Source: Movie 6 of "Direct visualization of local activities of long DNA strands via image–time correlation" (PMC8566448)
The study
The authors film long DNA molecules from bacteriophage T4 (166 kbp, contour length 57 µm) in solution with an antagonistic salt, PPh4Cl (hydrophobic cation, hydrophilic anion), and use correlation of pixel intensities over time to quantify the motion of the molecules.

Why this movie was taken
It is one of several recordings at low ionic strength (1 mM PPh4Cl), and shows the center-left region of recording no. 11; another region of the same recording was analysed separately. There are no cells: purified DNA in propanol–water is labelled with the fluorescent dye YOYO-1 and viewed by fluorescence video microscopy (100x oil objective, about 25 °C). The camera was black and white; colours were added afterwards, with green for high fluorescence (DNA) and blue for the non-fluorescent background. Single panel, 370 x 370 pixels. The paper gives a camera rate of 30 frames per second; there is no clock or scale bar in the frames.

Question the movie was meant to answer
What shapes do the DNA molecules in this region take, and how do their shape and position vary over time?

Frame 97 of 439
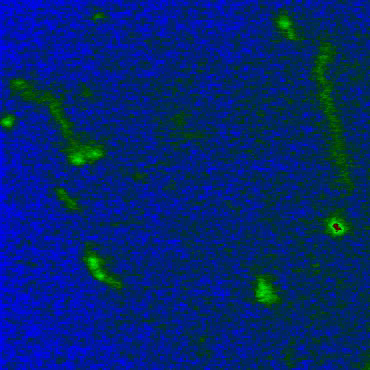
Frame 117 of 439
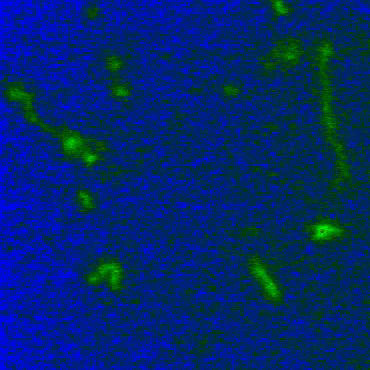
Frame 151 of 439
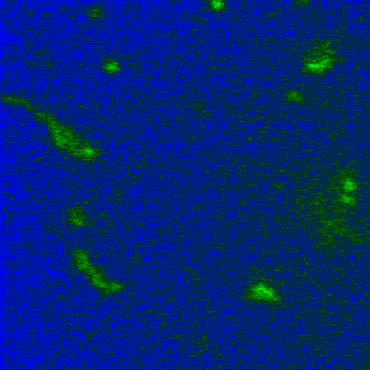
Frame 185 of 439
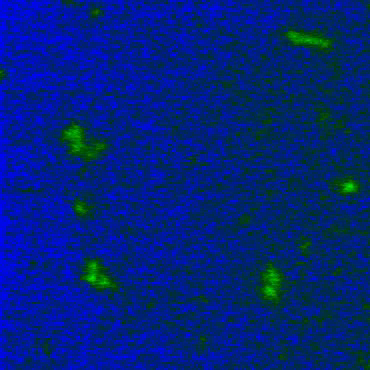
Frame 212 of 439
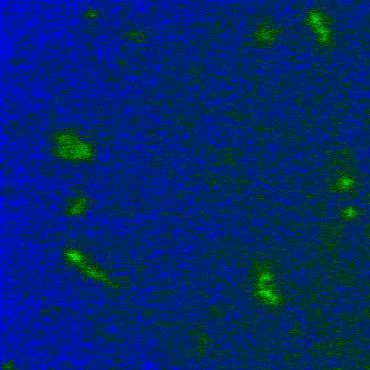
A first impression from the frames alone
A bead moves along a still-spanning strand before the gap opens, as if one of two parallel DNA segments broke first. Frames: at frame 126 the strand spans its full length with no bead. The earlier notes place the bead about 0.25 s before the gap, creeping upward while DNA still spans. At frame 138 the upper part is still a straight thin strand with a dense spot exactly at its cut end, and the lower part is short and separate. By frame 163 the upper part is one compact bright body. Known: a stretched polymer released at one end recoils from that end, so a dense blob grows there while the rest stays extended. That explains the bead after the cut but not before it. Inference: the strand may be a folded chain or two parallel molecules. The first break would send a recoil bead along the surviving segment, and the second would open the gap. A slack knot or a small second molecule sliding on the strand remains possible.

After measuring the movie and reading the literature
Drifting DNA probably made bead before strand broke
A bright spot did sit on a stretched DNA strand for about half a second before it broke, but the DNA below the spot kept its brightness, so the spot was more likely another small piece of DNA drifting onto the strand than the first of two parallel strands snapping.

First, what is not shown: the origin of the bead and any role in the break are inferred. There is one event, in one focal plane, with a nonlinear colour map, and no in-plane approach of a visitor was seen.

The strand is a long DNA molecule held at two places and stretched over about 23 µm. The first reader saw a bead on it before it broke, and that is right. Light gathers mid-strand from frame 125, and 8 of 9 frames from 128 to 136 exceed the control limit of a bead detector that also finds an obvious visitor at 54-64. The strand is continuous at 136 and open at 137. The lead is about half a second.

The reading, that one of two parallel segments broke first, predicts that brightness per length below the bead falls to about half. It did not: 424±10 before, 435±12 with the bead. With bright values compressed it was 300±7 and 285±8, a fall of about 5%, which is within 1.5 standard errors. Equal parallel segments are excluded; a much thinner companion is not.

The likelier account is another piece of DNA drifting onto the strand. The whole strand reads brighter than in any earlier window (525 against at most 486), the bead is off-axis in 4 of 8 frames, and a separate spot is left near the cut end from 142. Four visits without a break were counted: two on this strand, one in Movie 1, one in Movie 9. In Movie 9 a blur on the strand sharpens into a compact bead and blurs away again while the strand holds for some 290 frames more. That is arrival through focus, as proposed here.

Against this: the brightness rise shrinks to about 4% after correction, the bead moved faster than all 17 upward tracks (17 of 24 moved up), and it cannot be followed through 137-141. A slack loop or slip-knot of the strand itself remains possible at about one in four; it would need only 5% of the strand's light.

A mid-strand bead came first in 0 of 3 other breaks checked (Movies 1, 7, 9); in Movie 7 the detector was disturbed by the bright anchor. One of five visits was followed by a break. So nothing supports a trigger beyond a single coincidence.

The paper shows this strand in Figs 2, 9 and 10, with ~5 s steps in Fig. 10 that miss the bead and the cut, and reports disconnections in other recordings. The nearest other paper opened, PMC5904144, shows bright knots on confined DNA without breaks. What is new is small: the timing of one bead before one break.

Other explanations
1. Slack loop, slip-knot or hairpin in the strand itself (about 23%). For: gradual growth from 125, off-axis, left bulge at 124; a tracker linked a faint peak on the strand from y 153 (frame 105) to y 129 (frame 127), ending at the bead's place. Against that precursor: the brightest-point detector shows no excess and jumps in position at 105-127. Against: no measurable thinning of the strand, though a 5% bead would escape that test.
2. Local damage or unravelling where the strand later broke (about 6%). Against: the gap opened below the bead; no mid-strand precursor in 3 of 3 other breaks.
3. Two-step break of two equal parallel or folded segments (about 3%). Predicts ~212 below the bead; 435±12 measured; halving stays excluded with colour-map correction. A much thinner companion strand is not excluded.
4. Display or compression artefact (about 3%). Against: also in the overlapping Movie 5 view of the same recording; no duplicate frames.
The blob on the retracting end after the cut is ordinary recoil; condensation after a cut is also seen in Movies 1, 7 and 9.

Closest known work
PMC8566448 (opened): same recordings. Same: stretched strands disconnect; bright motile spot marked on a strand. Differs: no bead before a cut is described.
PMC5904144 (opened, passages): knots on DNA extended in nanochannels are persistent, localised bright features. Same look; differs in confinement, knots made by compression, no break.
PMC3799460 (listing only, not opened): uneven YOYO staining, background.
Four searches on breakage, paired strands and colliding DNA gave nothing closer. Left as new: only the timing of one bead about 0.5 s before one break, which may be chance.

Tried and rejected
- Halving below the bead: not found.
- Duplicate frames: none.
- In-plane approach: none seen.
- Same bead detector in the last 8 frames before other breaks: Movie 1 median 1.44 (control 1.66) and Movie 9 2.01 (control 1.99), no bead. Movie 7 was raised (4.33 vs 2.87; 2.3% of windows as high), but in 7 of 8 frames the peak lay at x 224-242 near the bright anchored end, not mid-strand, so that test is contaminated; by eye no mid-strand bead in alternate frames.
- In Movie 1 a small spot hovered near, not on, the strand just before its break.
- Post-cut total flux: too noisy (39,800±4,900 and 20,900±6,000 SD vs ~67,400).
- First linearity test: confounded by a fixed window, replaced.
- A causal test and a depth measurement cannot be made from one single-plane event; raw camera data are not available.

